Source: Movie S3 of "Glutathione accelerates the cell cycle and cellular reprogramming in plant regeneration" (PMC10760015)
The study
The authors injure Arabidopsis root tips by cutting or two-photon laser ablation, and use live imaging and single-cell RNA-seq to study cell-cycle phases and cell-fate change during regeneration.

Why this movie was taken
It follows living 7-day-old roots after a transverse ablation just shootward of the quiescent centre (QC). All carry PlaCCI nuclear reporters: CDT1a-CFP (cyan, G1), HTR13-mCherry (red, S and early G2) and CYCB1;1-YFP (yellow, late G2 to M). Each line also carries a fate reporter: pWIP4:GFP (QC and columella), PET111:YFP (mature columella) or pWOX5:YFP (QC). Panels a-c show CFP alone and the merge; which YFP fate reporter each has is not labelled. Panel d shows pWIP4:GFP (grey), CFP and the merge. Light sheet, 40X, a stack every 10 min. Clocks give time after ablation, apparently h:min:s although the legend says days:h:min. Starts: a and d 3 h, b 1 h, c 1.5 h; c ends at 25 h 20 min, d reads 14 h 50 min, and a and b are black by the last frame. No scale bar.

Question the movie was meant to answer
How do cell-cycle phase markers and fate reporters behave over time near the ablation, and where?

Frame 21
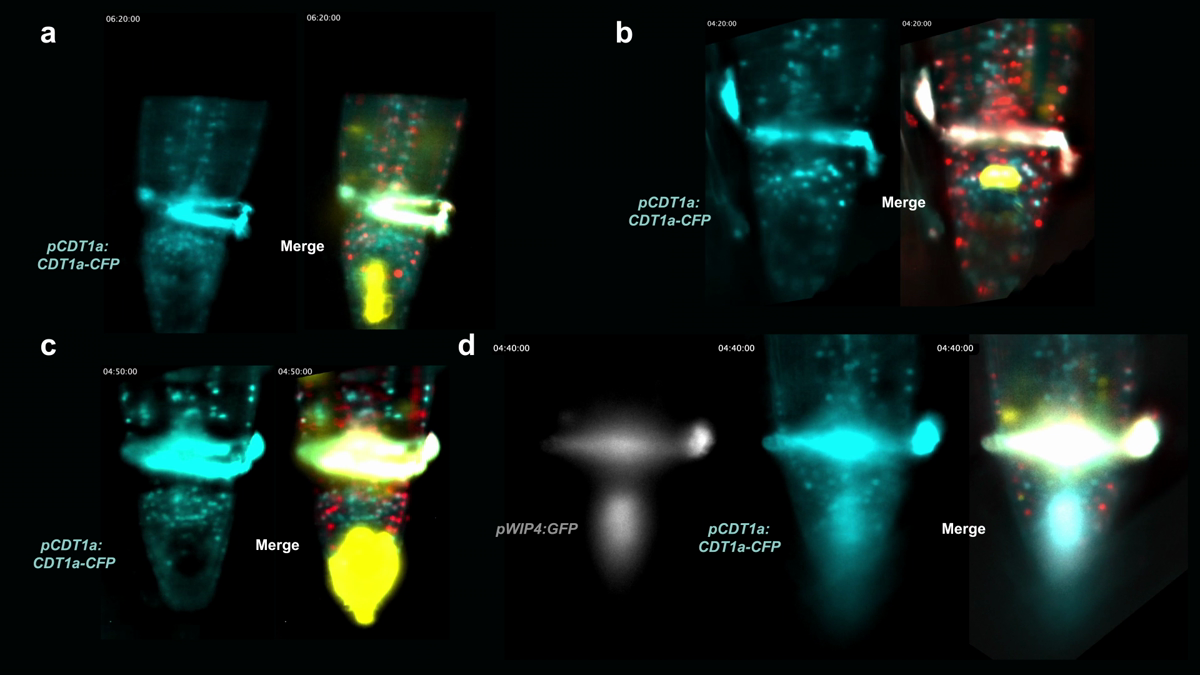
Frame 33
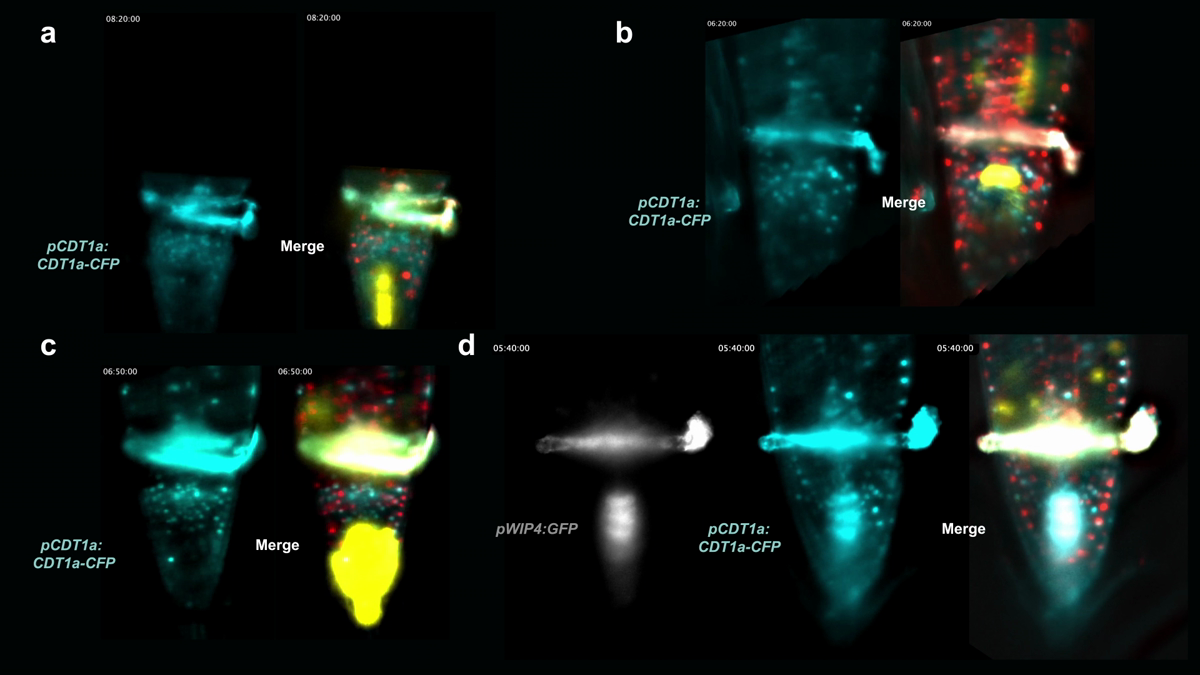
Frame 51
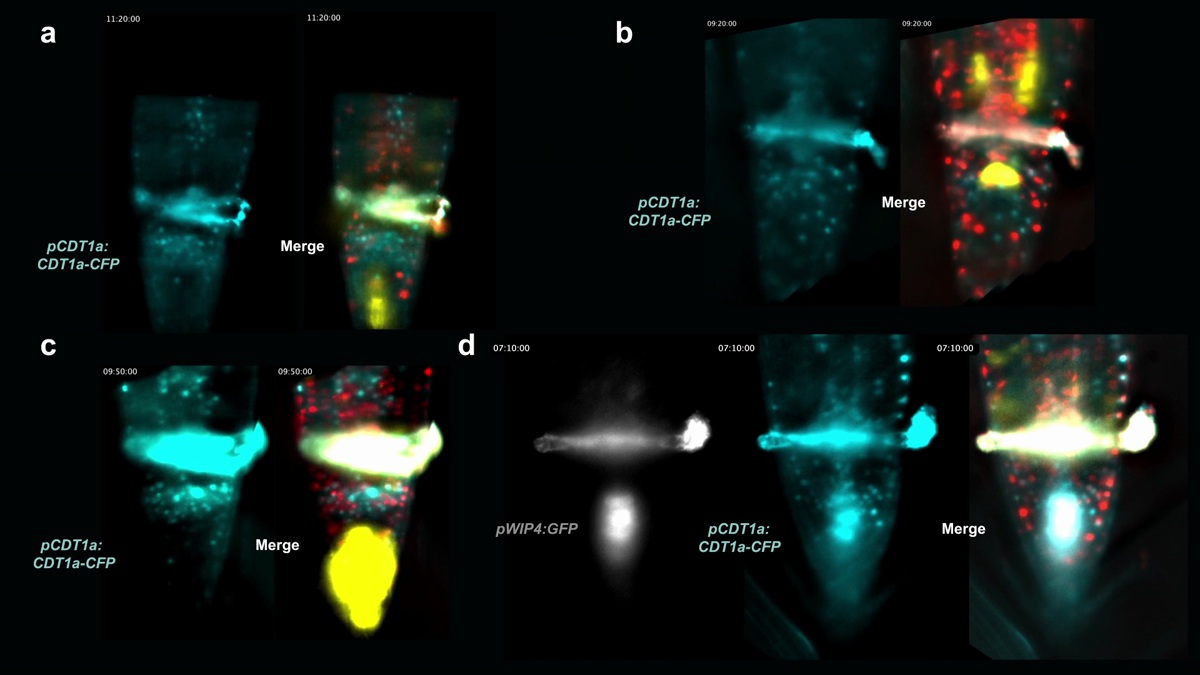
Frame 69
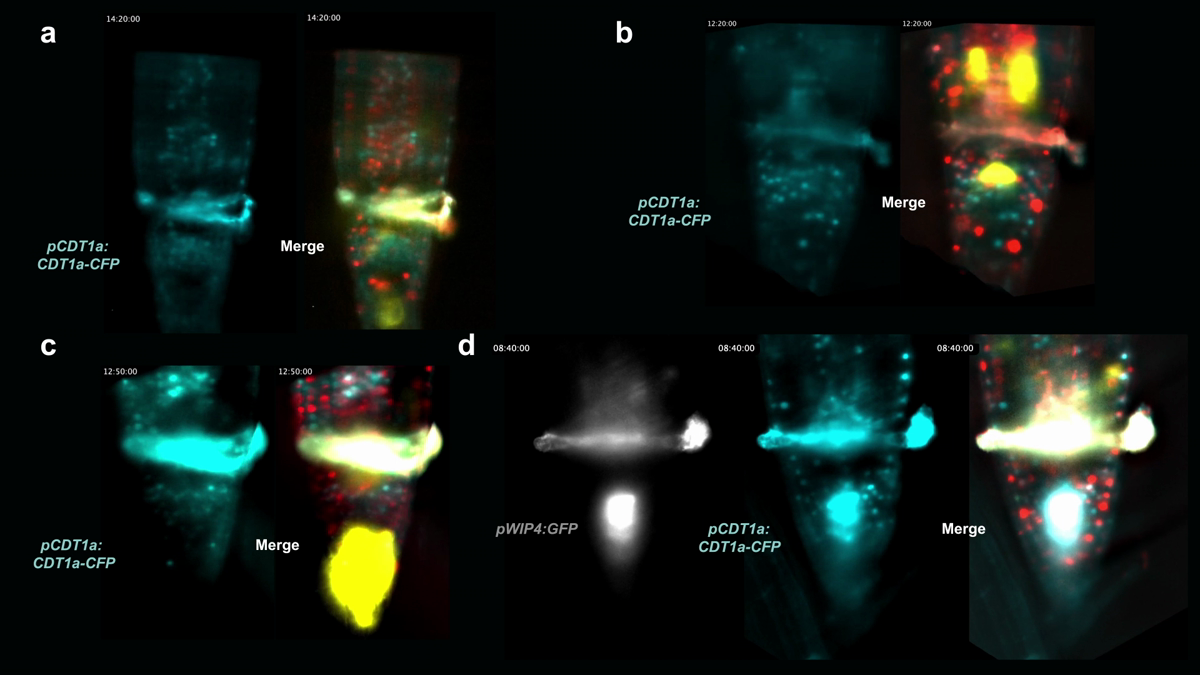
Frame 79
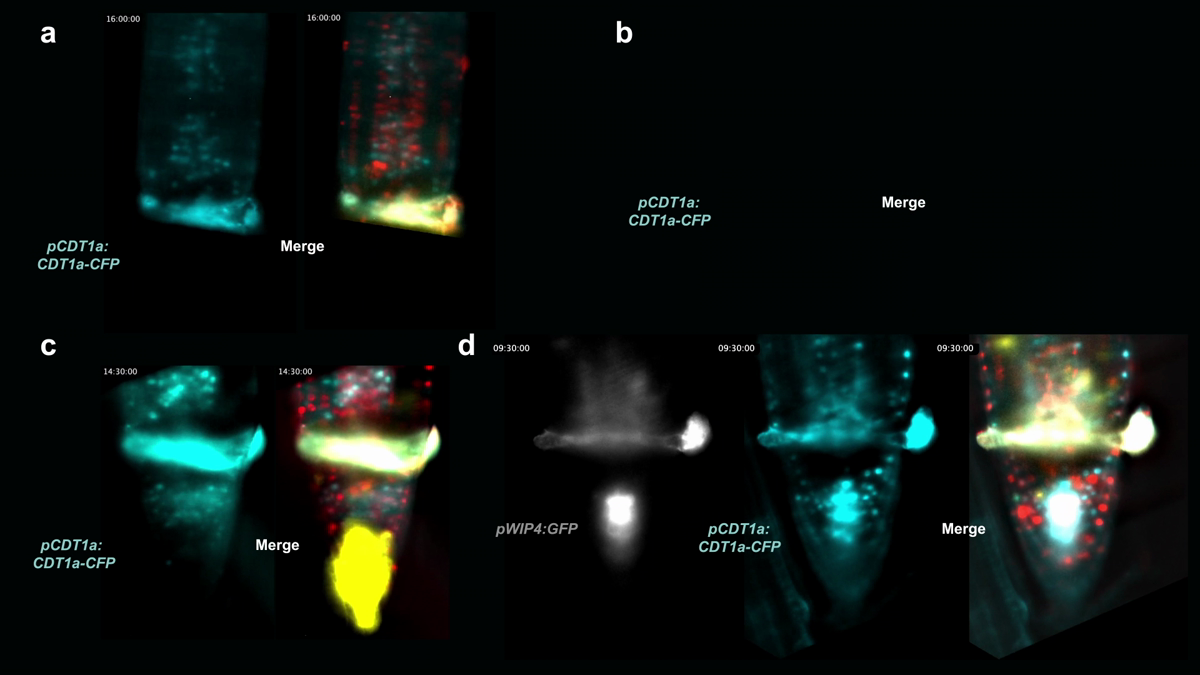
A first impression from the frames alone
Probable new pWOX5 signal arises as two strands set back from the cut, one flank before the other, and may later join. Seen: a YFP strand appears on one flank at about 5 h and a weaker partner on the other at about 6 h. Both strengthen to 9 h 20 min and broaden until they nearly meet by 13 h 50 min. Their strongest part lies above the wound, with HTR13 nuclei between them and the cut. The old distal YFP domain persists. Inference: QC-type identity may start at two stele positions, such as two vascular poles or a ring seen in section, and later converge on one centre. The one-hour lag suggests each side responds independently. The set-back suggests the cells touching the wound are not the first to change. Reporter identity in b is not labelled, and late blur may exaggerate the joining.

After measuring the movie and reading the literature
New stem-cell-centre signal starts beside the root core
In one root severed by laser, a stem-cell-centre reporter came back at about five to six hours as two strips flanking the root's core just above the wound, a pattern that earlier work already describes for this gene in cut roots before it narrows to one new centre.

What cannot be tested comes first. One root carries pWOX5:YFP, there is no transverse view, and no tissue marker. Pole versus ring, independence of the two sides, and cause are therefore open.

When dead cells sever a root tip, the stump builds a new quiescent centre. The legend names panel b's extra yellow reporter as pWOX5:YFP. In that root, yellow above the wound is near background until about 4 h, then grows in two fixed files, the right from about 5 h and the left from about 6 h. Cell-cycle YFP shares the colour, so I asked how long yellow lasts at one spot without pWOX5. Single blocks reach 8.5 h here, against at most 5.8 h in five other roots; one block each in c and d passes 5 h. The strands are very probably WOX5.

The set-back is real on both sides, but the strands leave the top of the field, so their peak is unknown. The lag holds: scaled to each plateau and matched for distance to the wound, the right leads in 16 of 16 comparisons from this one root, by 0.17-1.0 h. That counts against wound slope as its whole cause; depth, section plane and clipping remain. The joining begins as the stump loses sharpness, yet blurring an earlier frame to that sharpness raises the valley ratio only to 0.31, against 0.92-1.0 seen. Section drift, out-of-plane light, clipping and real spread stay possible.

The strands lie at about 0.34-0.37 of the half-width; the stele edge in two confocal roots lies at 0.35-0.46. This favours a sleeve at the stele border over inner poles, as inference, with pericycle not excluded.

The pattern is known. A review describes faint WOX5 at 6 h in the most rootward SCARECROW cells, later retracting from the endodermis to the centre. A 2026 paper reports endodermal and stele WOX5 above the cut from 12 h, confined by 60 h. The source paper's Fig 5C shows two pWIP4 strands flanking the centre at 24 h, and Fig 5E shows amyloplast cells on both flanks at 18 h. Against generality, WIP4 in panel d is a broad block rather than two clear strands. The text I read does not describe WOX5 return, and Figs 3, 6, S7, S9 and S10 do not show it.

What is left is a continuous record in one ablated root and its left-right asymmetry. It needs more roots and transverse stacks before it means more than the known broad return of WOX5.

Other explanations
1. Two discrete vascular poles: about 22%. For: cut-induced auxin response is first seen in protoxylem (review); sides differ in time even at matched distance. Against: strands lie near the stele edge rather than well inside it, but pericycle or pole-adjacent cells are not excluded.
2. CYCB1;1-YFP only: about 5%. For: it can form paired flank bands, it clusters near the cut at 2 and 4 h in Fig S10, and 1 block each in c and d stays on just over 5 h. Against: an outer patch in the same root pulses within 1-2 h while strands grow for 8 h; 0 of 5 other roots show long-lived strands. It may add to the earliest right-hand rise.
3. Display or bleed-through artefact for the strands: about 3%. Rise starts before any saturation.
Joining is a separate matter: real spread, drift of the section, out-of-plane light and clipping are all open; in-plane blur alone fails.
The lag is also separate: independent timing versus depth or section plane cannot be decided in 1 root.

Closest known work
PMC13087494 (opened): review reporting, from Efroni 2016, faint WOX5 in the most rootward SCR-expressing cells at 6 h after cutting, later retracting from the endodermis to the centre; and, from Sena 2009, WOX5 staying at the sides of the stele with NPA. Same: timing, flanks, set-back, later centring. Differs: excision and fixed time points.
PMC13221652 (opened): WOX5 in endodermal and stele cells above the cut from 12 h, confined to the new QC by 60 h. Same places; later first time point.
PMC10685261 (opened): laser-ablation review; vascular cells replace an ablated QC. No paired strands in the passages read.
PMC10760015 (source, opened): Fig 5C shows paired strands with pWIP4.
Left as new: a continuous 10-min record of WOX5 return in 1 laser-ablated root, with one side 0.17-1.0 h ahead. Efroni 2016 and Sena 2009 were not opened (28 failed), so absence of the asymmetry in print is not shown.

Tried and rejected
CYCB1;1 alone: rejected by persistence in 5 other roots, noting 1 block each in c and d above 5 h. My view that blur causes most of the joining: withdrawn, synthetic blur gives 0.31 against 0.92-1.0 observed. My view that wound slope explains the lag: weakened, lag survives distance matching. First onset test with unclipped index: contaminated by fading cyan nuclei, replaced. WIP4 in panel d as a second example: a broad diffuse block from about frame 80, not two clear strands, which goes against generality to that root. No micrometre distances: no scale bar.

